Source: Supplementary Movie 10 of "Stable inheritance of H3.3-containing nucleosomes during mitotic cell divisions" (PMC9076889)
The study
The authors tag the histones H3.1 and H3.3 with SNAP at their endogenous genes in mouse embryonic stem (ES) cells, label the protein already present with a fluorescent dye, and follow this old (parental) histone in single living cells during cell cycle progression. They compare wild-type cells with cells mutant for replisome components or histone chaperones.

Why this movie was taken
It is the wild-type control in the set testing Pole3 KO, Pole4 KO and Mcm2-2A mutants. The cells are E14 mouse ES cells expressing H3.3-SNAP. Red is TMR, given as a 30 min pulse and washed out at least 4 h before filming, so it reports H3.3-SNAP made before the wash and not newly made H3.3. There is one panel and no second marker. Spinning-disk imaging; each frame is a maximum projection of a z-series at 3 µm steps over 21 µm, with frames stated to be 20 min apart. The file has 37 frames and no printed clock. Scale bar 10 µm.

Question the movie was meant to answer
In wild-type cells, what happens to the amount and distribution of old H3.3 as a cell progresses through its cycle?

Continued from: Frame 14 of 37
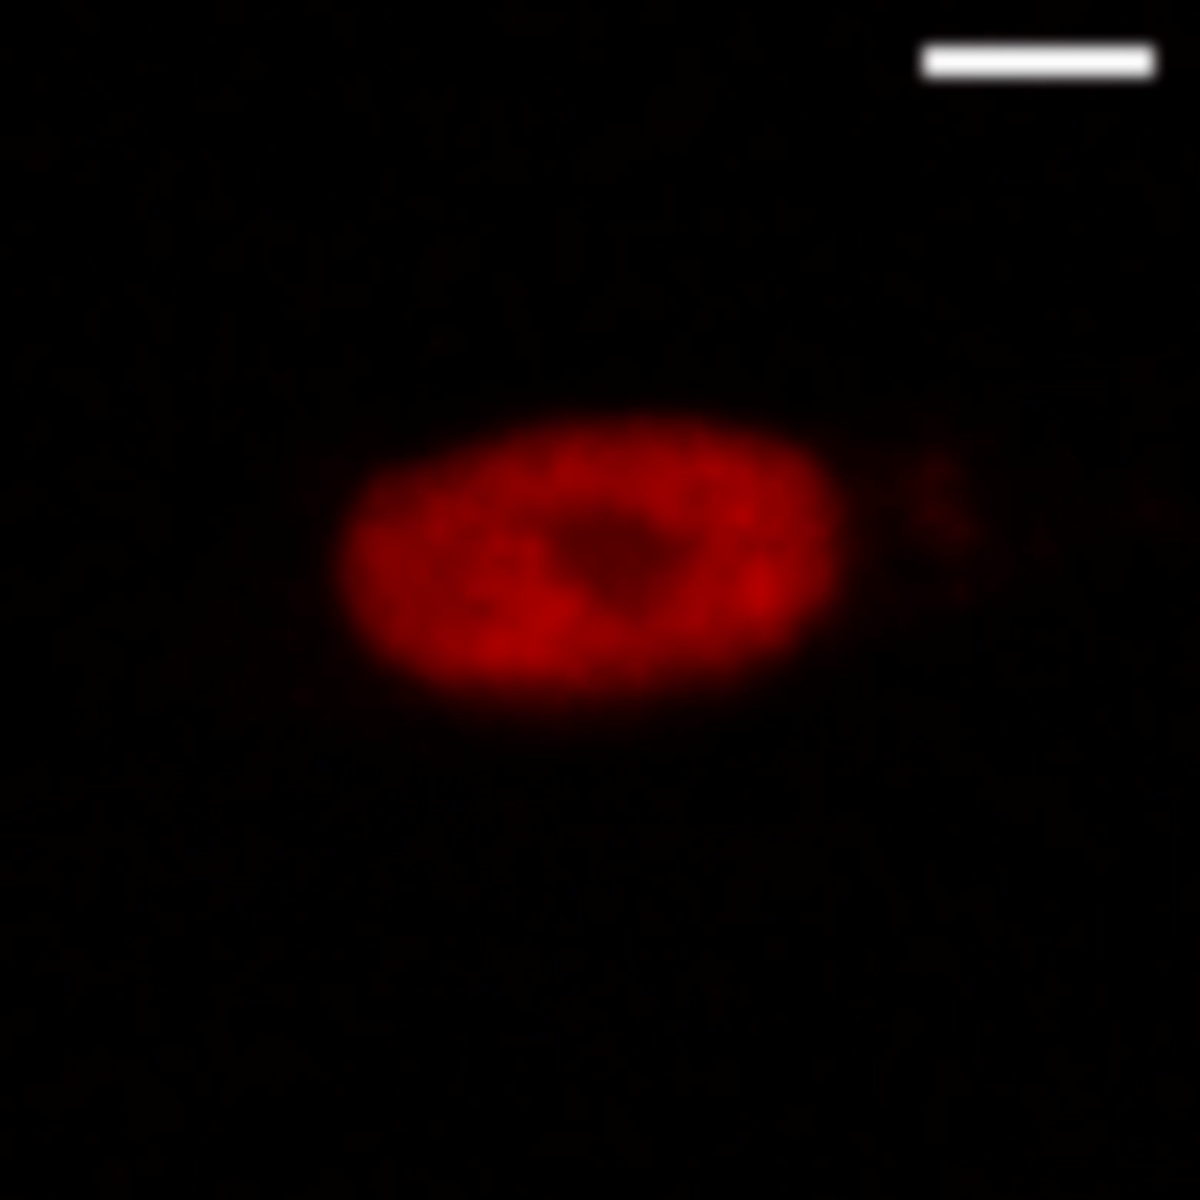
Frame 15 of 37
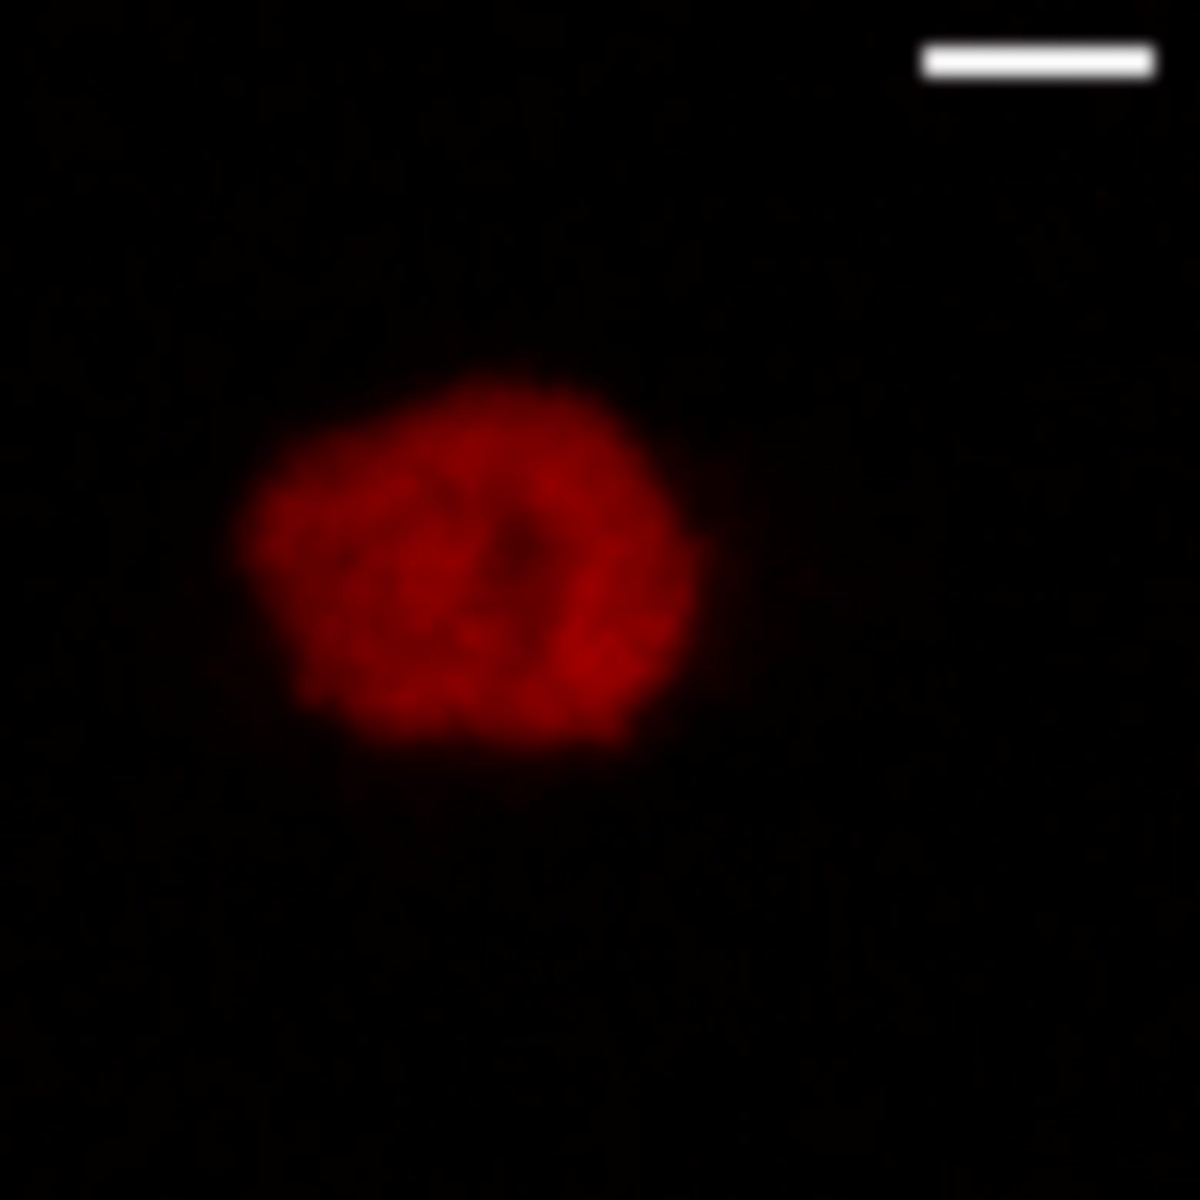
The nucleus abruptly loses its elongated shape while the cell keeps its old H3.3 in chromatin, so forces on it have probably changed. Within 20 min it shortened from about 21.5 to 19.5 µm, widened from about 12 to 15.5 µm and shifted about 5 µm. Its outline is now angular, with small corners, as if a soft nucleus is pulled or pressed at several points. The faint haze beyond its ends has largely gone, which fits a cell that has retracted or begun to round up, though turning could also contribute.

TMR is dimmer as the projected area rises by roughly 15%, so spreading of the same histones could account for much of the drop; sudden eviction is not needed. The probable nucleolus is smaller and less distinct, most likely because chromatin overlies it in the projection. Rounding plus a fading nucleolus would also suit approaching mitosis, but H3.3 chromatin remains finely uneven, without clear condensed chromosomes, so that is only a possibility.

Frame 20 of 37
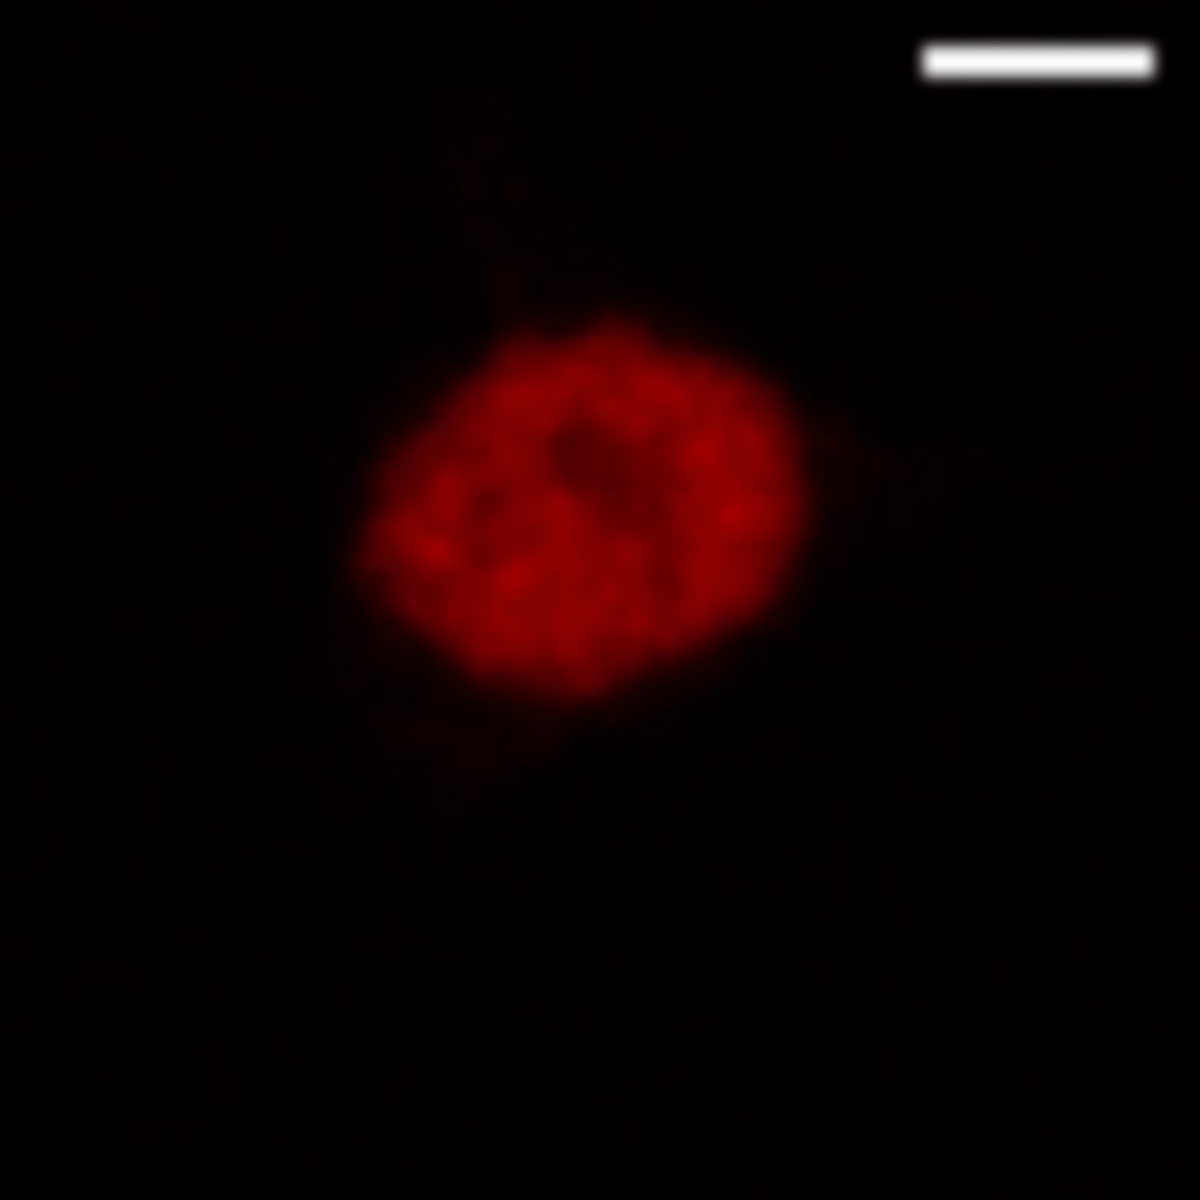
The cell has stayed in interphase with a broad, rounded nucleus for another 100 min, still holding its old H3.3. That weakens my suggestion that rounding meant imminent mitosis: mammalian prophase is usually well under an hour, and no chromosomes have condensed. More likely the cell relaxed from its stretched form, although this larger outline would also suit growth in S or G2.

The nucleus stayed nearly in place for about 80 min, then shifted roughly 4 µm in the last 20. Faint haze is again visible on several sides, so the cell has probably re-spread. TMR varies slightly without progressive loss, and looks a little brighter as the outline tightens to about 18.5 by 15 µm.

The probable nucleolus widened into a long gap across the nucleus, then became compact again, probably through turning or nucleolar remodelling. Brief H3.3 foci beside it may be compact perinucleolar chromatin. Chromatin now looks somewhat coarser, which could be focus or very early condensation. Isolated puncta outside the nucleus are transient, perhaps dye-containing vesicles.

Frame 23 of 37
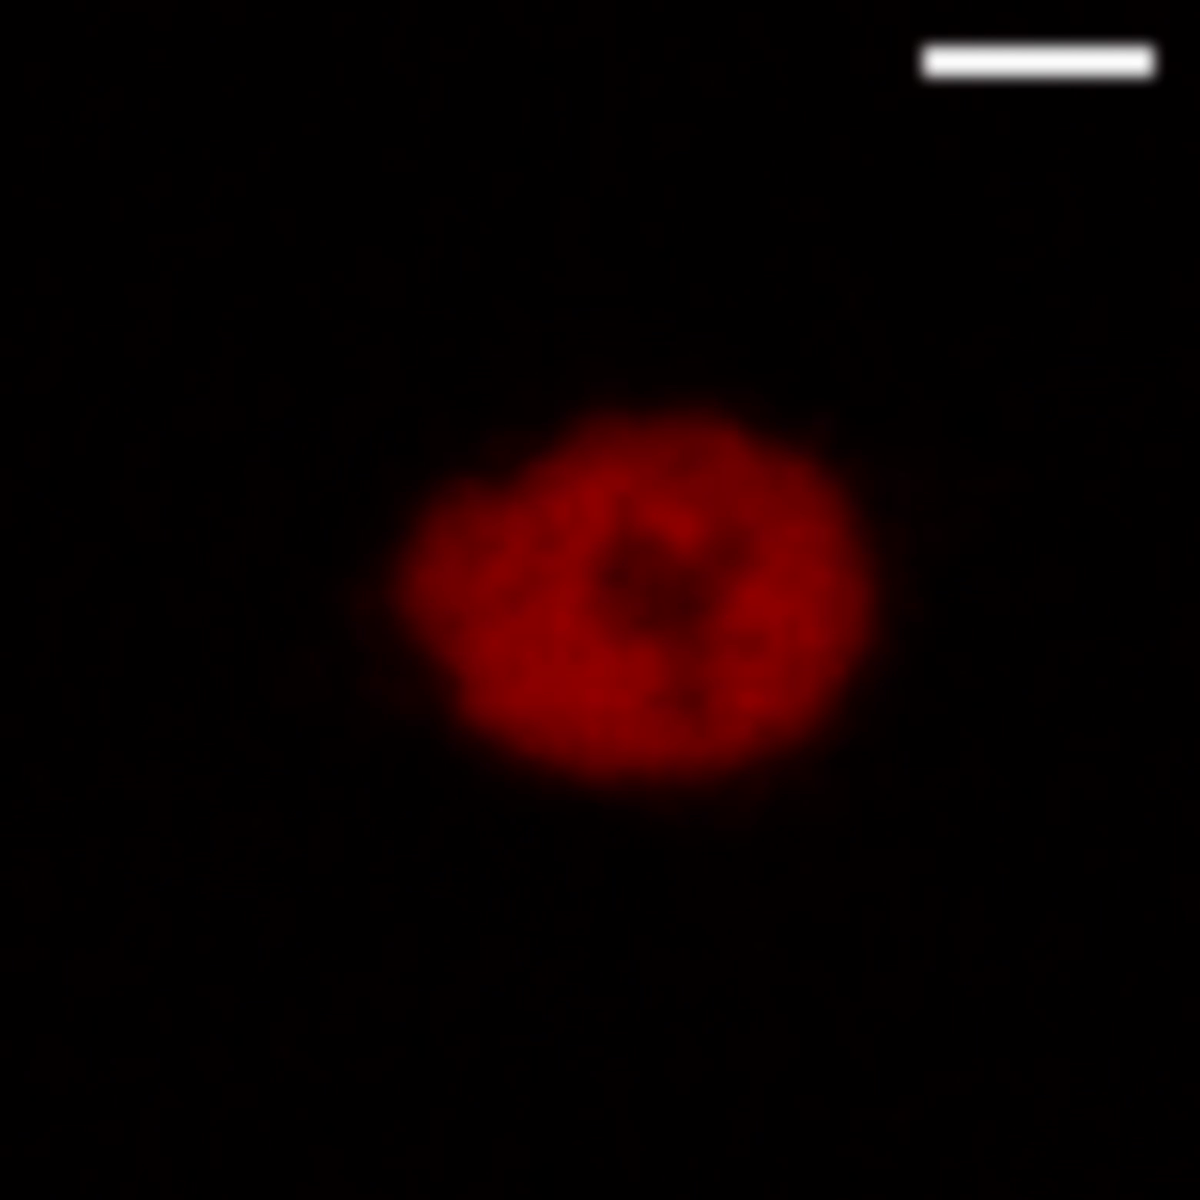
The cell is still in interphase, more than 7 h into the movie, and keeps its old H3.3 in chromatin. The coarser chromatin I noted last time has not progressed to condensation: an hour later H3.3 is finely textured again, so focus or a transient rearrangement is more likely than early prophase.

The nucleus first narrowed to about 13 µm, then broadened to about 20.5 by 16 µm, moving roughly 4 µm mainly in the last 20 min. A shallow dent beside one end has deepened into a blunt lobe, probably where the cytoskeleton or a neighbouring cell indents this soft nucleus. TMR brightened slightly at the narrowest point and dimmed on broadening, as a retained stock spread over a changing outline would.

The probable nucleolus is now a larger, branched gap about 5 µm across, bordered by an H3.3-rich patch. Nucleolar remodelling or fusion is possible, but turning could also reveal it. Replication remains plausible but unmarked.

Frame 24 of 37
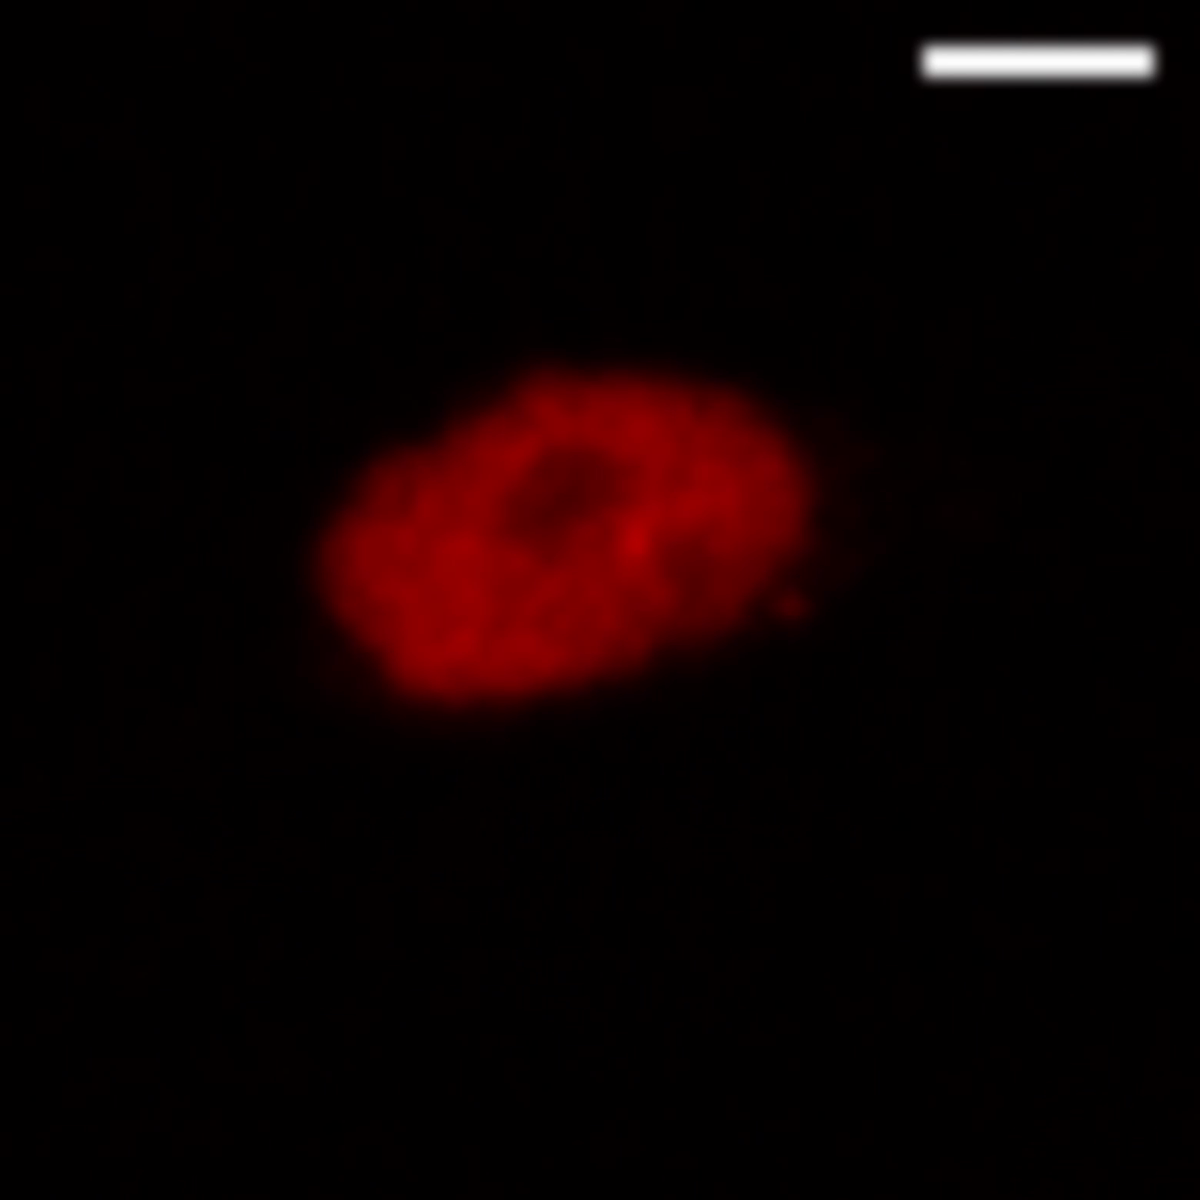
The cell remains in interphase with its old H3.3 still in chromatin, and its soft nucleus has again been squeezed or turned rather than losing histone. Within 20 min it narrowed from about 15.5 to 13 µm at nearly the same length, tilted and moved about 4 µm, while its dent became shallower. Projected area fell by roughly a tenth and TMR brightened by about as much, the reverse of the last broadening, as expected of a retained stock of label.

The branched gap now appears as two weaker gaps with a bright H3.3 focus between them. These could be two nucleoli, or lobes of one seen from another angle, so fusion is not supported. The focus may be perinucleolar heterochromatin: in other work, DAXX–ATRX deposits H3.3 at pericentric repeats (PMC10907377). Overlapping chromatin could produce it too.

A small punctum lies just outside the nucleus, probably a dye-containing vesicle, although a tiny chromatin fragment cannot be excluded. The slightly crisper texture falls short of condensation and may reflect focus.

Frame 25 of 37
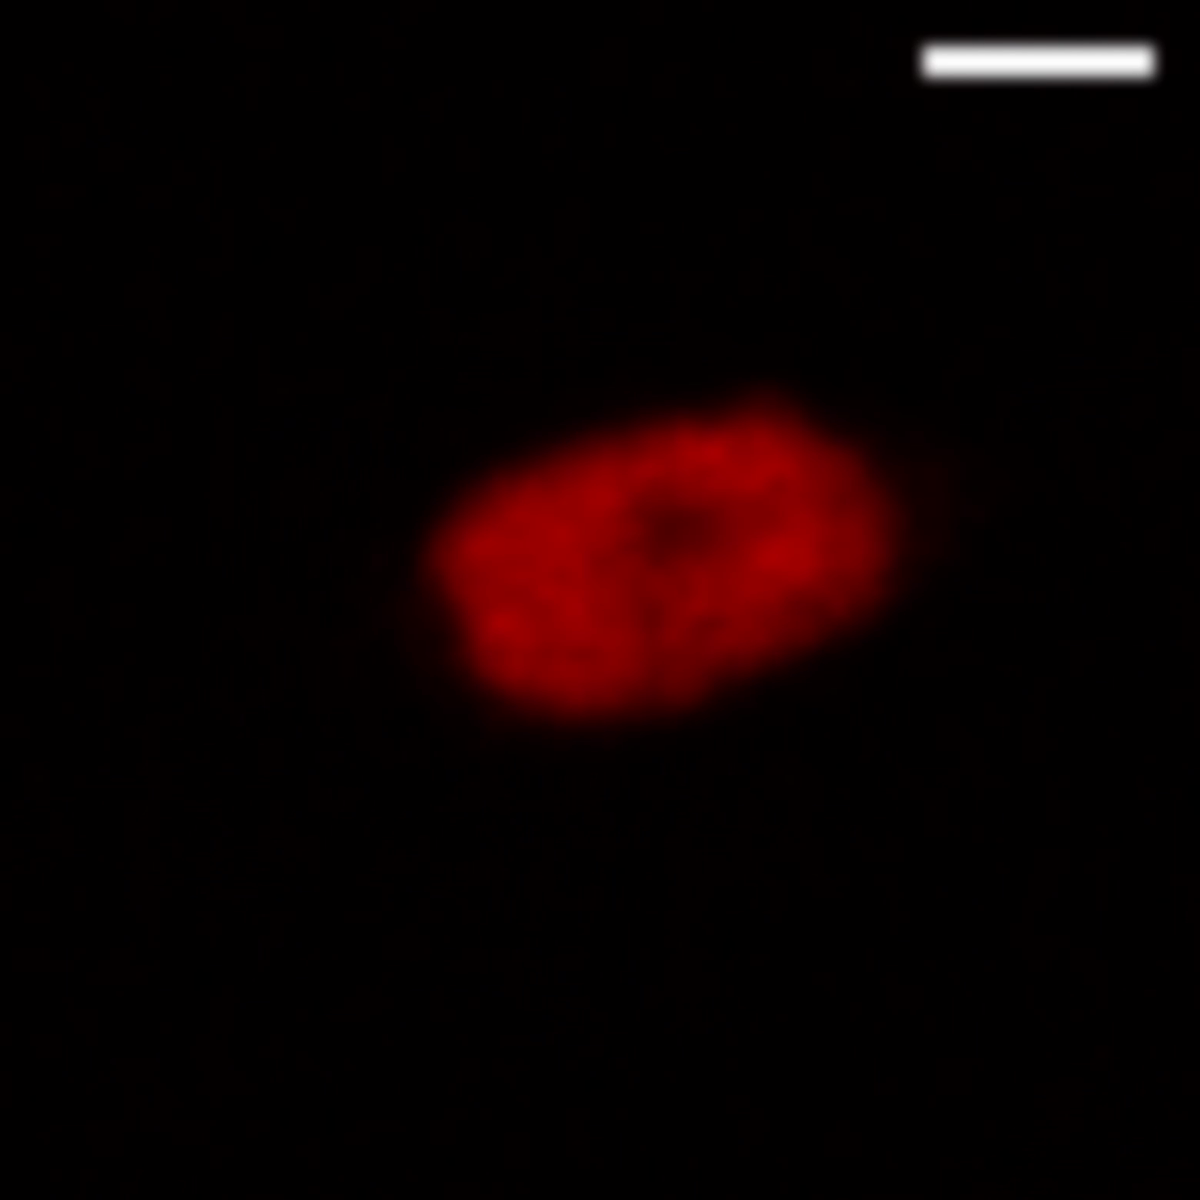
The cell stays in interphase, now about 8 h into the movie, and keeps its old H3.3 in chromatin as its nucleus compacts a little further. The nucleus has shortened and narrowed slightly, from about 21 by 13 to 20 by 12 µm, and moved about 4 µm. TMR is slightly brighter over this smaller outline, which again fits a retained stock packed into less projected area. The dent has smoothed out and a small corner has appeared on the same side, so the forces deforming the nucleus are probably short-lived and local.

One of the two probable nucleolar gaps has nearly disappeared and the other has shrunk to about 3 µm. The sharp H3.3 focus between them is no longer distinct, leaving only a broader bright patch nearby. Turning or overlapping chromatin explains this more simply than nucleolar disassembly, and it weakens the case for a stable heterochromatin focus. The outside punctum has gone, favouring a mobile vesicle over a chromatin fragment. No chromosomes have condensed.

